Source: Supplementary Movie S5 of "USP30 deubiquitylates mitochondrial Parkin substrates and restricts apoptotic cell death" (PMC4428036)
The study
The authors work with human hTERT-RPE1 epithelial cells overexpressing YFP-Parkin. They deplete USP30, a deubiquitylase located at mitochondria, by siRNA for 72 h, then treat the cells with drugs that stress mitochondria or engage the apoptosis machinery, and follow the cells live.

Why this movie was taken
It follows cells given ABT-737 (10 µM), a synthetic BH3-mimetic that binds anti-apoptotic BCL2-family proteins. Four panels, the ABT737 label applying to all: top left NT1 (non-targeting control siRNA); top right U30D1 and bottom right U30D3 (two different USP30 siRNAs); bottom left Epox (the proteasome inhibitor epoxomicin with ABT-737; its siRNA condition is not stated on the panel, presumably control). Grey is YFP-Parkin. Pink is DRAQ7, a dye that cannot cross an intact cell membrane and so marks dead cells. Widefield imaging, 20x objective, one frame every 30 min; the printed clock (h:min) runs from 00:00 to 12:00. No scale bar is visible.

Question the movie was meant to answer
How do cell appearance and DRAQ7 labelling behave over time under ABT-737, and do the four conditions differ?

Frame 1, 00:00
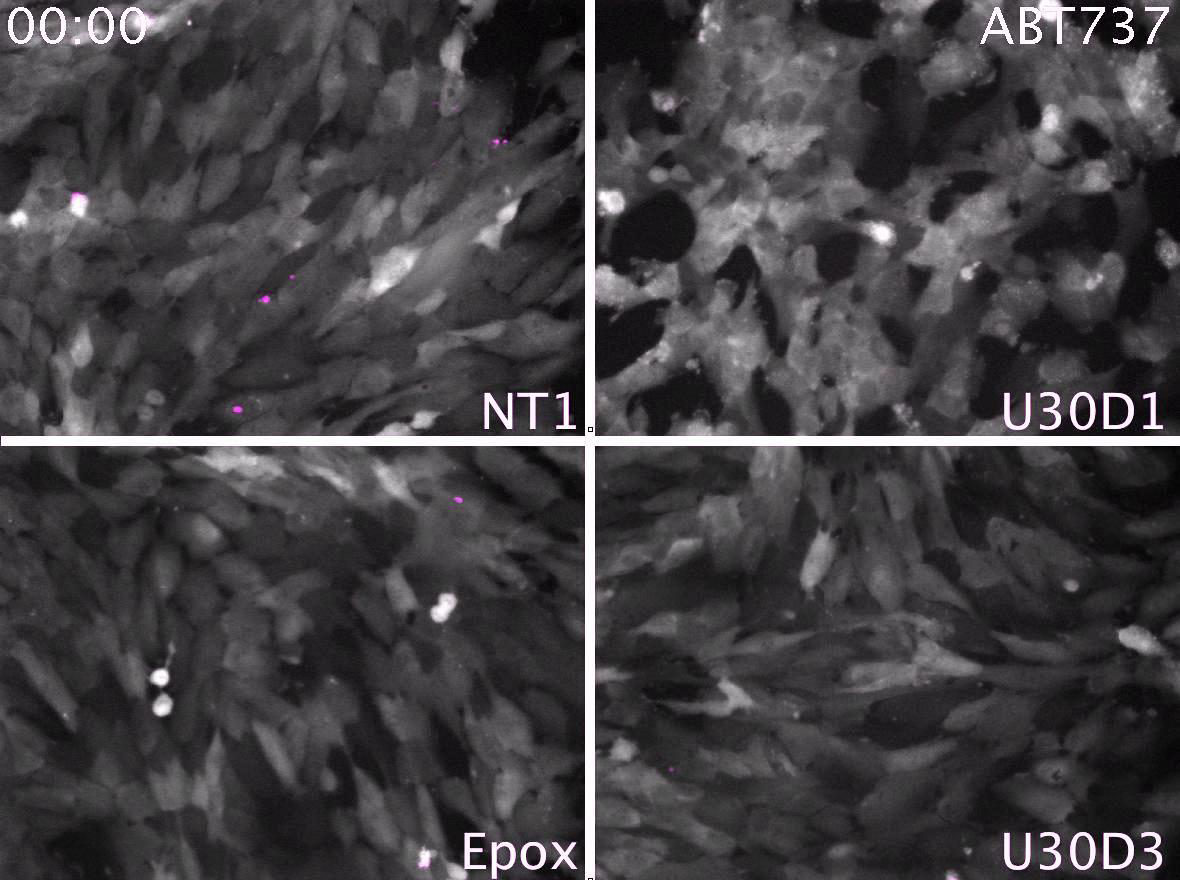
These RPE1 epithelial cells survive because anti-apoptotic BCL2-family proteins on the mitochondrial outer membrane restrain BAX and BAK. In other work, ABT-737 occupies BCL-2, BCL-XL and BCL-w but not MCL-1 or A1, so many cells tolerate it (PMC2901261). If the restraint fails, BAX/BAK pores release cytochrome c, caspases dismantle the cell, and the plasma membrane later ruptures, letting DRAQ7 reach the DNA. USP30 removes ubiquitin from outer-membrane proteins, opposing Parkin (PMC7362391); the test is whether losing it lowers the threshold for death. Epoxomicin probably serves as a comparison that adds proteotoxic stress.

At time zero, NT1, Epox and U30D3 cells form nearly confluent sheets of spread, often spindle-shaped cells. YFP-Parkin is mostly diffuse, as expected of cytosolic Parkin not massed on mitochondria; under CCCP in a companion movie it gathers into bright clusters visible in the same kind of low-magnification view, though subtle recruitment could be missed. A few bright, rounded cells are dying or dividing, and sparse DRAQ7 spots mark background death.

The U30D1 cells already differ: large gaps break their layer, and some cells are rounded, lumpy or grainy, yet almost none carry DRAQ7. They look stressed or poorly attached but still membrane-intact. U30D1 cells start out similarly gappy in companion movies with CCCP and ABT-263, so early ABT-737 action is unlikely to explain it. As U30D3 cells lack this look, USP30 loss alone may not explain it either; stronger knockdown, off-target toxicity or lower density are possible.

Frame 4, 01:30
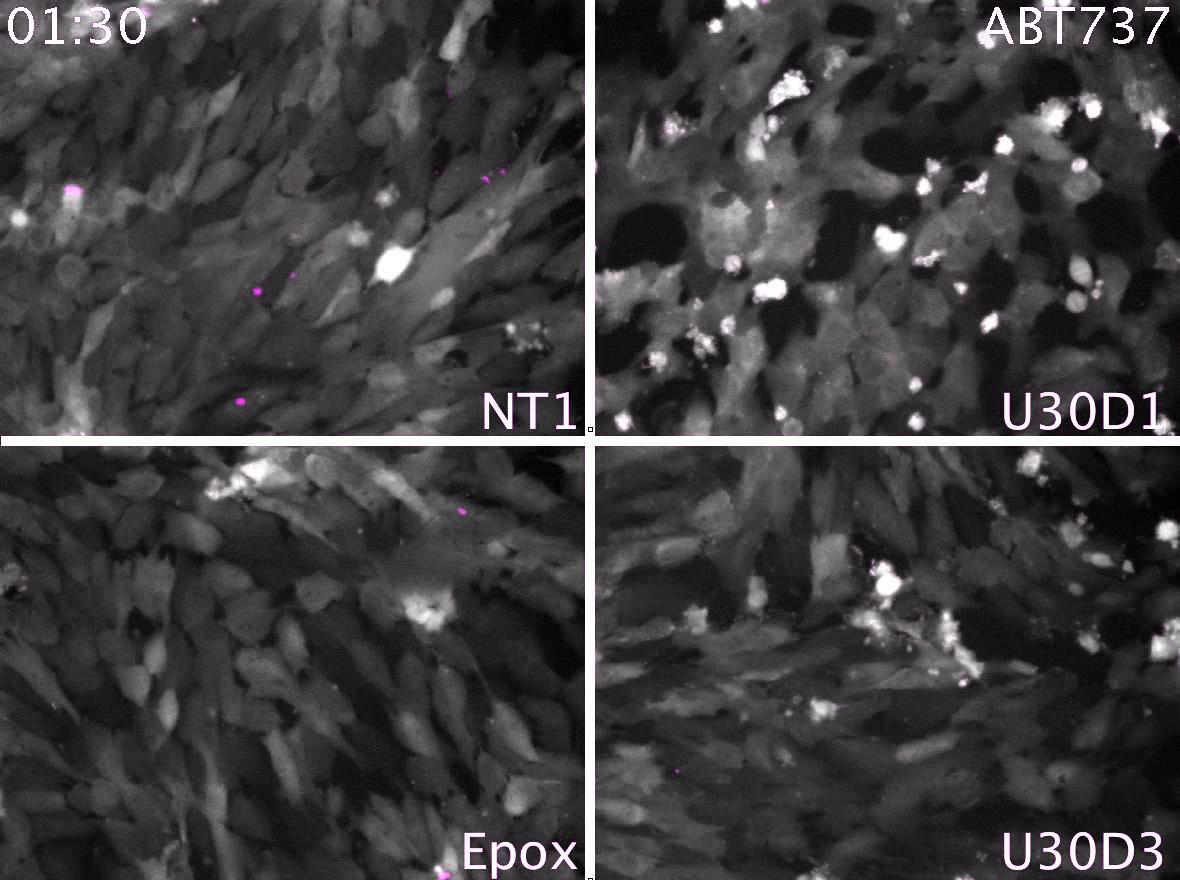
USP30-depleted cells are now entering apoptosis in numbers, while most control cells hold out. U30D1 cells begin first: a few shrink and bleb by 00:30 to 01:00, then many more do so by 01:30. U30D3 cells stay flat until 01:00, then over the next half hour about a dozen contract into bright, blebbing clusters and open gaps in their sheet. This weakens the idea that only U30D1's early stress matters, though its head start remains a confounder.

The abrupt collapse fits BAX/BAK pores opening in an all-or-none way, with caspases probably activating ROCK1 so that actomyosin squeezes out blebs. YFP-Parkin probably looks brighter because the cytoplasm is packed into a smaller, thicker body. The newly blebbing cells remain almost free of DRAQ7, so their membranes are still mostly intact.

NT1 and Epox lose only a few cells. One rounded Epox pair has respread as two separate cells, so it was probably finishing division, not dying.

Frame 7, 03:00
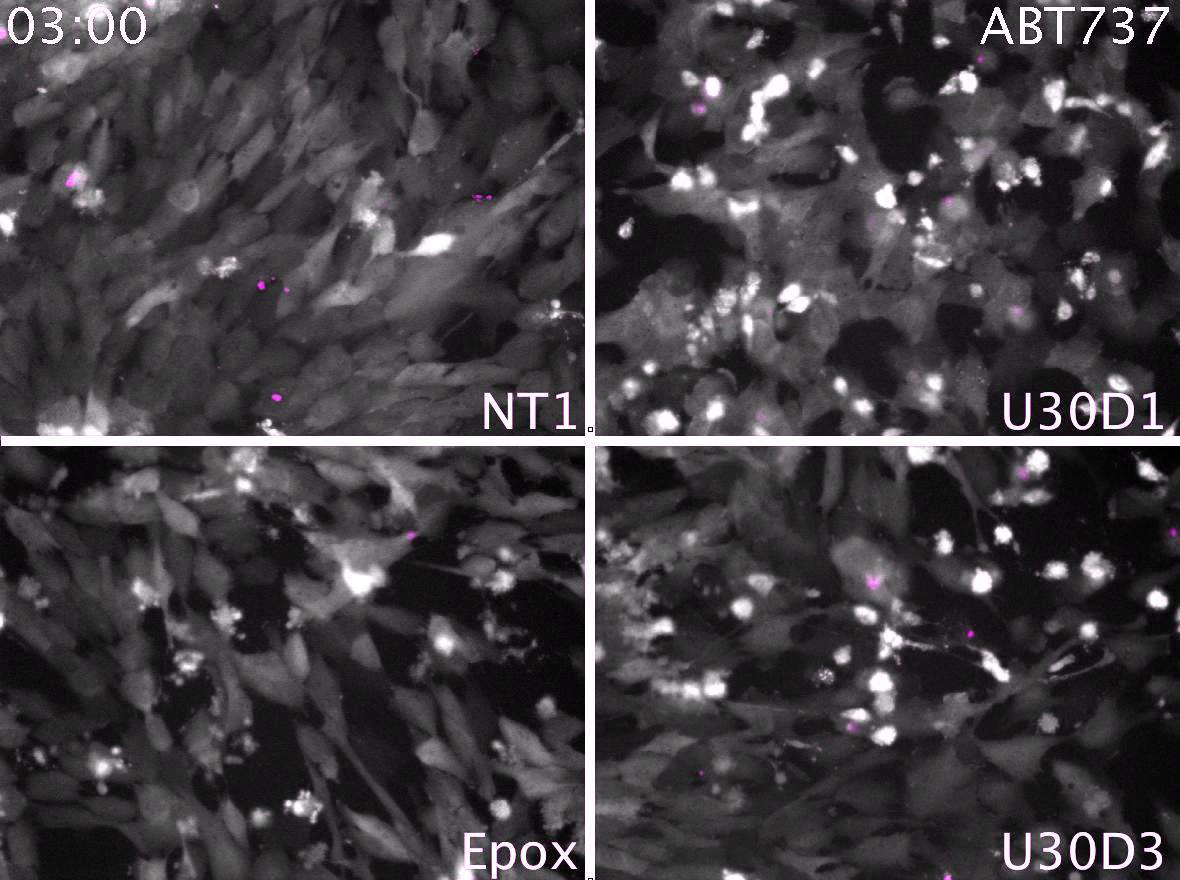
Control-siRNA cells, if that is what the epoxomicin panel holds, have now lost their resistance. Epox cells stay mostly flat until 02:00, but by 03:00 many have shrunk into blebbing clusters and wide gaps part the spindle-shaped survivors. Defocus at 02:30 hides the exact onset. In other work, proteasome inhibition stabilises NOXA, which neutralises the MCL-1 that ABT-737 spares; that build-up could explain the delay, but epoxomicin alone might also kill. NT1 loses only scattered cells and keeps its sheet, so ABT-737 alone remains tolerated.

In both USP30-depleted populations more cells collapse, and U30D3's ragged clusters round into compact bodies from 02:00. A few dead or dying cells now admit DRAQ7, faintly in U30D1 from 02:30, while most bright bodies still exclude it. Membrane rupture therefore trails blebbing by an hour or more, as expected of secondary necrosis in culture without phagocytes. Some U30D1 survivors spread into a central gap, so the remaining cells can still move.

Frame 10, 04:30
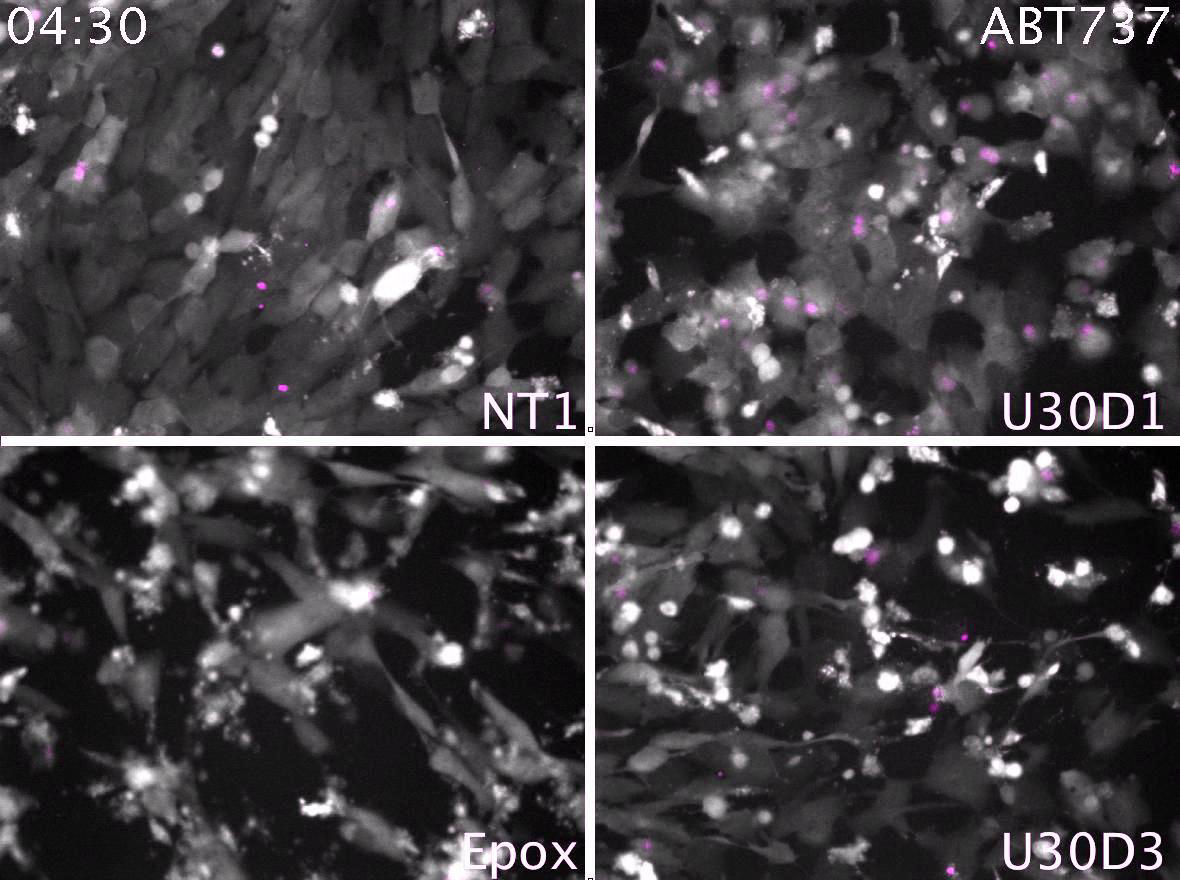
The early-dying U30D1 cells are now losing their plasma membranes. DRAQ7-positive nuclei rise from a handful to a couple of dozen, while fewer compact bodies stay intensely bright, probably because soluble YFP-Parkin leaks out as DRAQ7 enters, though some bodies may float off or lie out of focus. This is roughly three hours after the main wave of blebbing.

Most of U30D3's rounded bodies still exclude DRAQ7. Its collapse began at a similar time but has been more drawn out, from under ten bright bodies at 01:30 to about forty now, so many of its dying cells are simply younger. Some bodies already compact by 03:00 also remain sealed, so the delay to rupture probably varies between cells too.

Epox cells fragment fastest: blebbed clusters break into debris resembling apoptotic bodies, leaving thin, isolated survivors. Hardly any take up DRAQ7, so a DRAQ7 count would badly underestimate death here.

In NT1, a very large flat cell still spread at 03:30 is gone by 04:00, leaving a wide hole beside a ragged, intensely bright mass that probably contains it. By 04:30 the mass has smoothed into a compact elongated body without breaking up, so it may have contracted rather than died. A few other NT1 cells bleb, and neighbours partly refill the hole, so the control sheet remains largely viable and motile.

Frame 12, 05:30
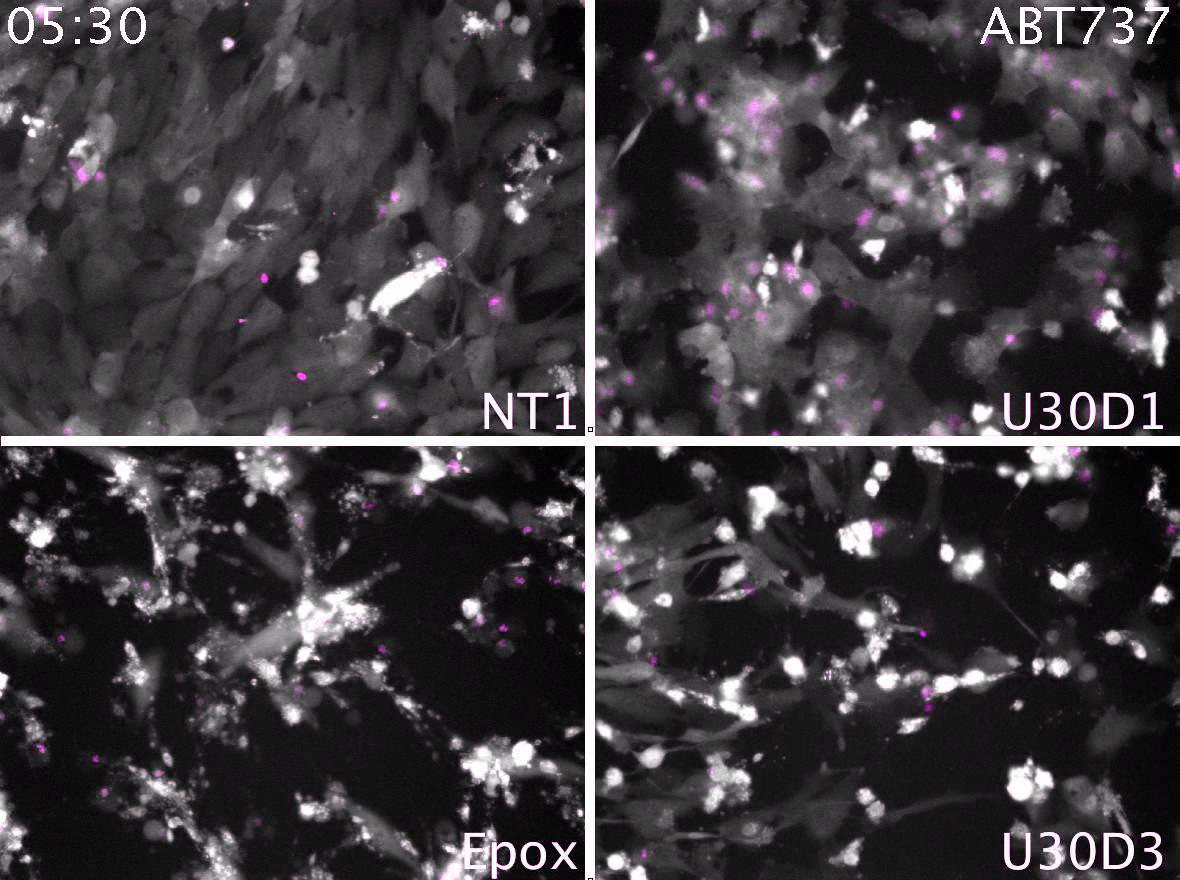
The epoxomicin-treated cells now reach the stage U30D1 cells reached earlier: their dying bodies begin to lose membrane integrity. A few small DRAQ7 spots at 05:00 become about twenty by 05:30, about two and a half hours after mass blebbing, though the blur at 04:30 could have hidden faint ones. Their small size suggests shrunken or fragmented nuclei. Most remaining spindle cells collapse too, so few intact ones are left.

In U30D3, new blebbing clusters form by 05:00 among previously flat cells and the sheet thins further, yet DRAQ7 still marks only about a dozen bodies among roughly fifty bright ones. Asynchronous entry probably reflects cell-to-cell differences in BCL2-family balance.

U30D1 keeps rupturing, with half again as many DRAQ7-positive nuclei as an hour earlier, about forty in all. Many flat cells nevertheless persist and shift position as gaps merge, so early sensitivity does not extend to every cell; uneven knockdown is one possibility.

NT1 loses another cell, which blebs at 05:00 and breaks up by 05:30, while neighbours largely close the earlier hole. Two rounded NT1 pairs seen at 04:30 respread by 05:00 to 05:30, so control cells are still dividing under the drug.

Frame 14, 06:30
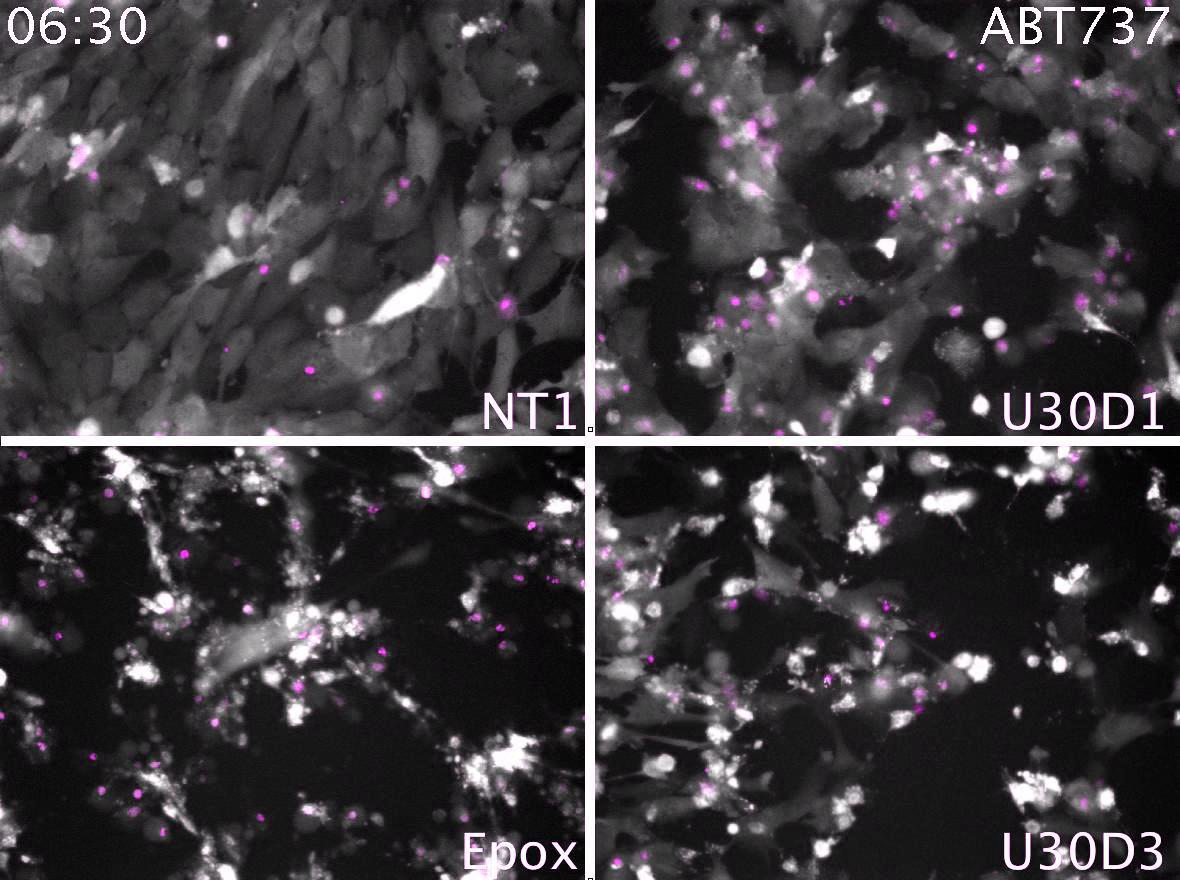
Membrane rupture now reaches U30D3 as well: its DRAQ7-positive bodies more than double, from about a dozen at 05:30 to nearly thirty, some four to five hours after its first blebbing wave. These cells also seem to follow apoptosis with secondary necrosis, only later than U30D1, partly because they entered apoptosis over a longer period. New deaths continue alongside, as one isolated flat cell still intact at 06:00 shrinks to a blebbed remnant by 06:30. This renewal of intact dying bodies helps keep the DRAQ7 count behind the true toll.

Epox cells rupture fastest now: their DRAQ7 count also more than doubles, from about twenty to nearly fifty, among the debris, and several of the last spindle cells collapse by 06:00.

U30D1 shows more distinct DRAQ7 nuclei, about sixty, partly because focus sharpens, while surviving flat cells keep reshaping around the gaps. A smooth, bright, DRAQ7-negative sphere appears by 06:30; without blebs, it could be mitotic or detaching.

NT1 keeps its sheet with little new DRAQ7. A rounded pair present at 05:30 is gone by 06:30, with a flatter cell nearby, probably daughters respreading after division.

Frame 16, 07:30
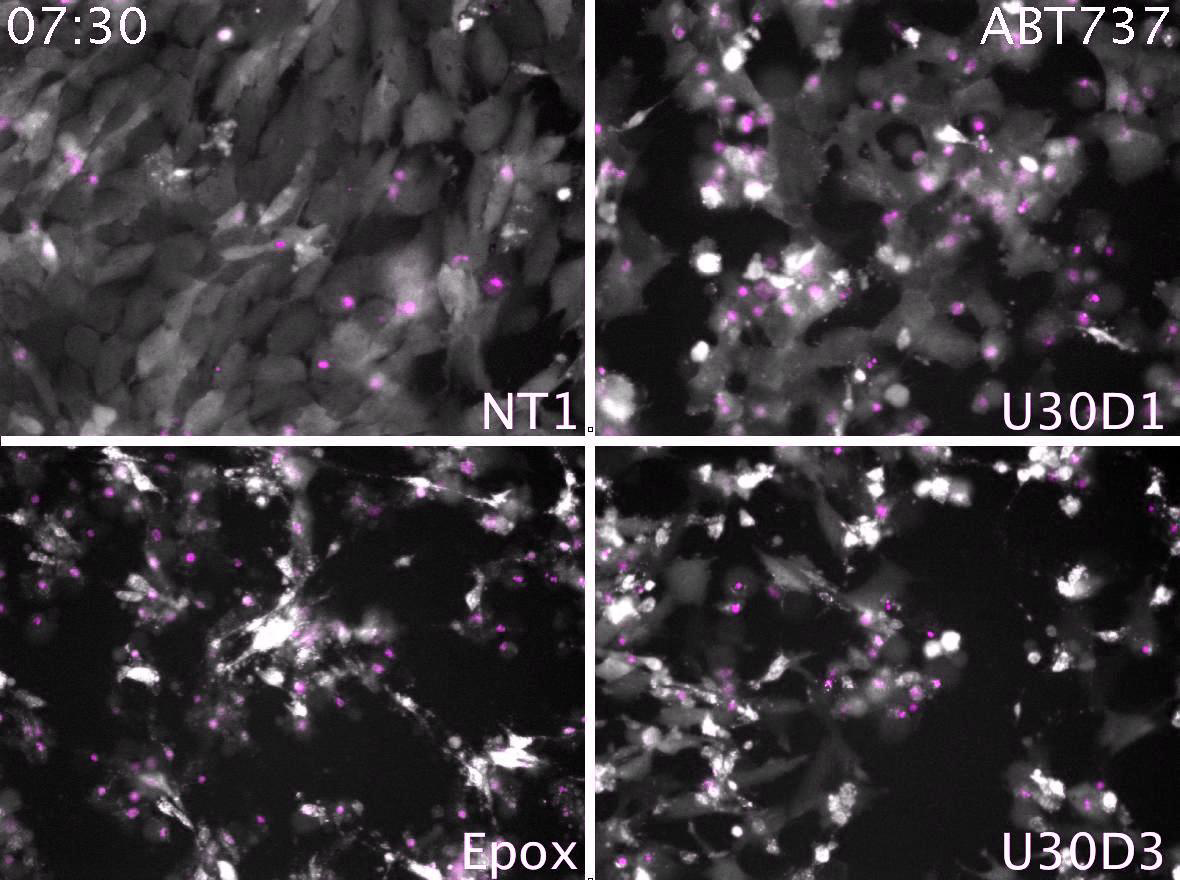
Rupture of the epoxomicin-treated bodies now overtakes U30D1: DRAQ7-positive nuclei in Epox climb from nearly fifty to about eighty within the hour, while U30D1 levels off near sixty. Epoxomicin plus ABT-737 has also killed one of the last spread Epox cells. The large flat cell among the central debris contracts into a bright, blebbed body by 07:00, with a thin process still attached, then becomes a ragged, elongated remnant by 07:30. This collapse within one frame interval, hours after most neighbours, fits variable timing of BAX/BAK pore opening followed by rapid caspase action.

NT1's very bright elongated cell disappears by 07:00, leaving a hazy YFP patch in which a DRAQ7 nucleus stands out by 07:30. It probably rounded up out of focus and died; the surrounding sheet stays largely intact, though NT1's DRAQ7 count also creeps up to nearly twenty.

U30D1's flat survivors spread into the upper central gap while space reopens beside them, so many remain motile. The earlier smooth sphere is gone, its fate unresolved. DRAQ7 rises modestly in U30D3, where several flat cells persist but a spread central one narrows.

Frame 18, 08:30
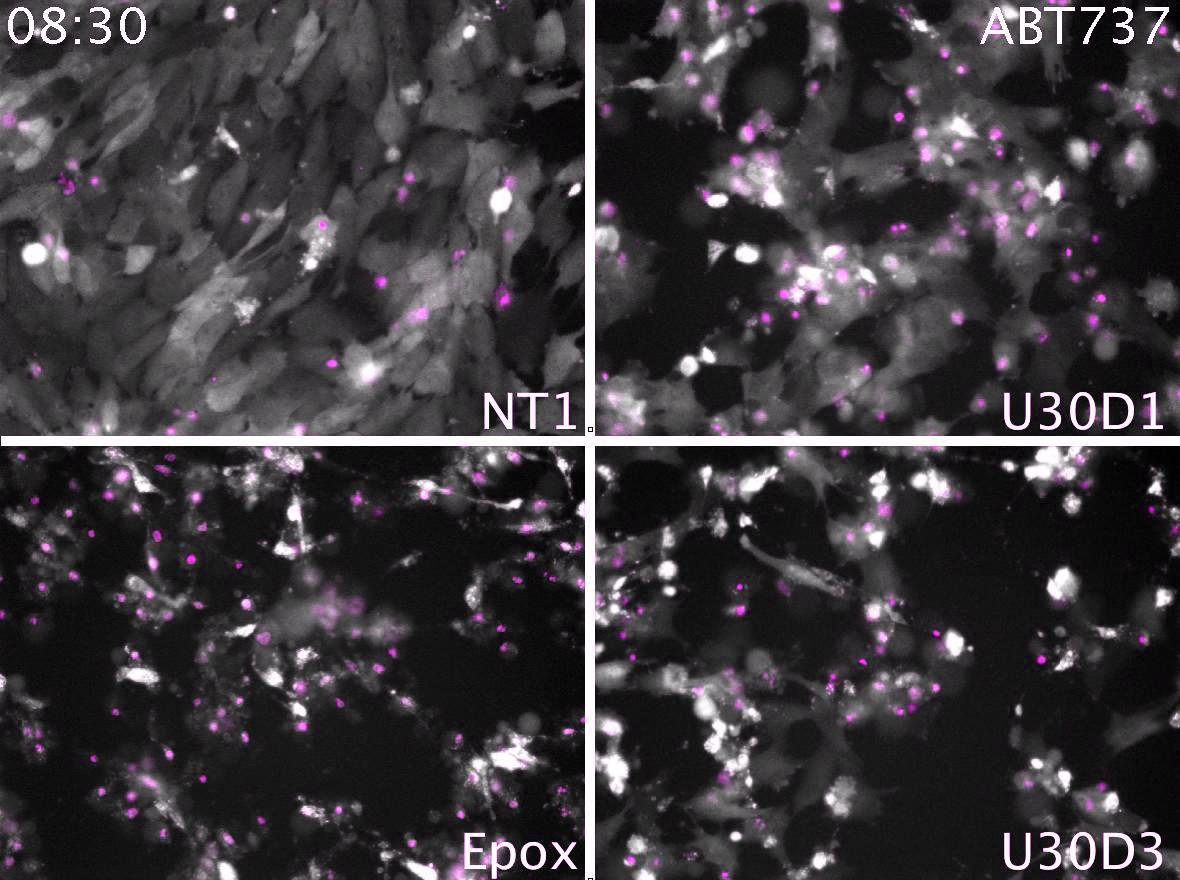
USP30-depleted and control cells still enter apoptosis, but at very different rates. In U30D3, several flat and spindle-shaped cells along the crowded side collapse into bright, blebbed bodies by 08:00, some of which become smooth spheres by 08:30. One spread cell vanishes and a compact body takes its place, so it probably contracted. Older U30D3 bodies keep rupturing meanwhile, and their DRAQ7 count rises by more than a third, from about forty to over fifty; the newly collapsed bodies mostly exclude the dye.

NT1 is not fully protected: two cells shrink into bright bodies by 08:00 and break into granular clusters by 08:30. A spindle cell rounds up and another smooth sphere appears, either mitotic or about to die. The sheet remains mostly continuous.

In Epox, the recently collapsed central remnant fades to a hazy patch with blurred DRAQ7 by 08:00. It probably leaked YFP-Parkin and lifted off, since a debris strand beside it also disappears. DRAQ7 across the field climbs to about a hundred nuclei as the remaining bodies leak.

U30D1's flat cells retract spiky margins as gaps open and shift, with little new DRAQ7; this could be migration, weakened adhesion or both.

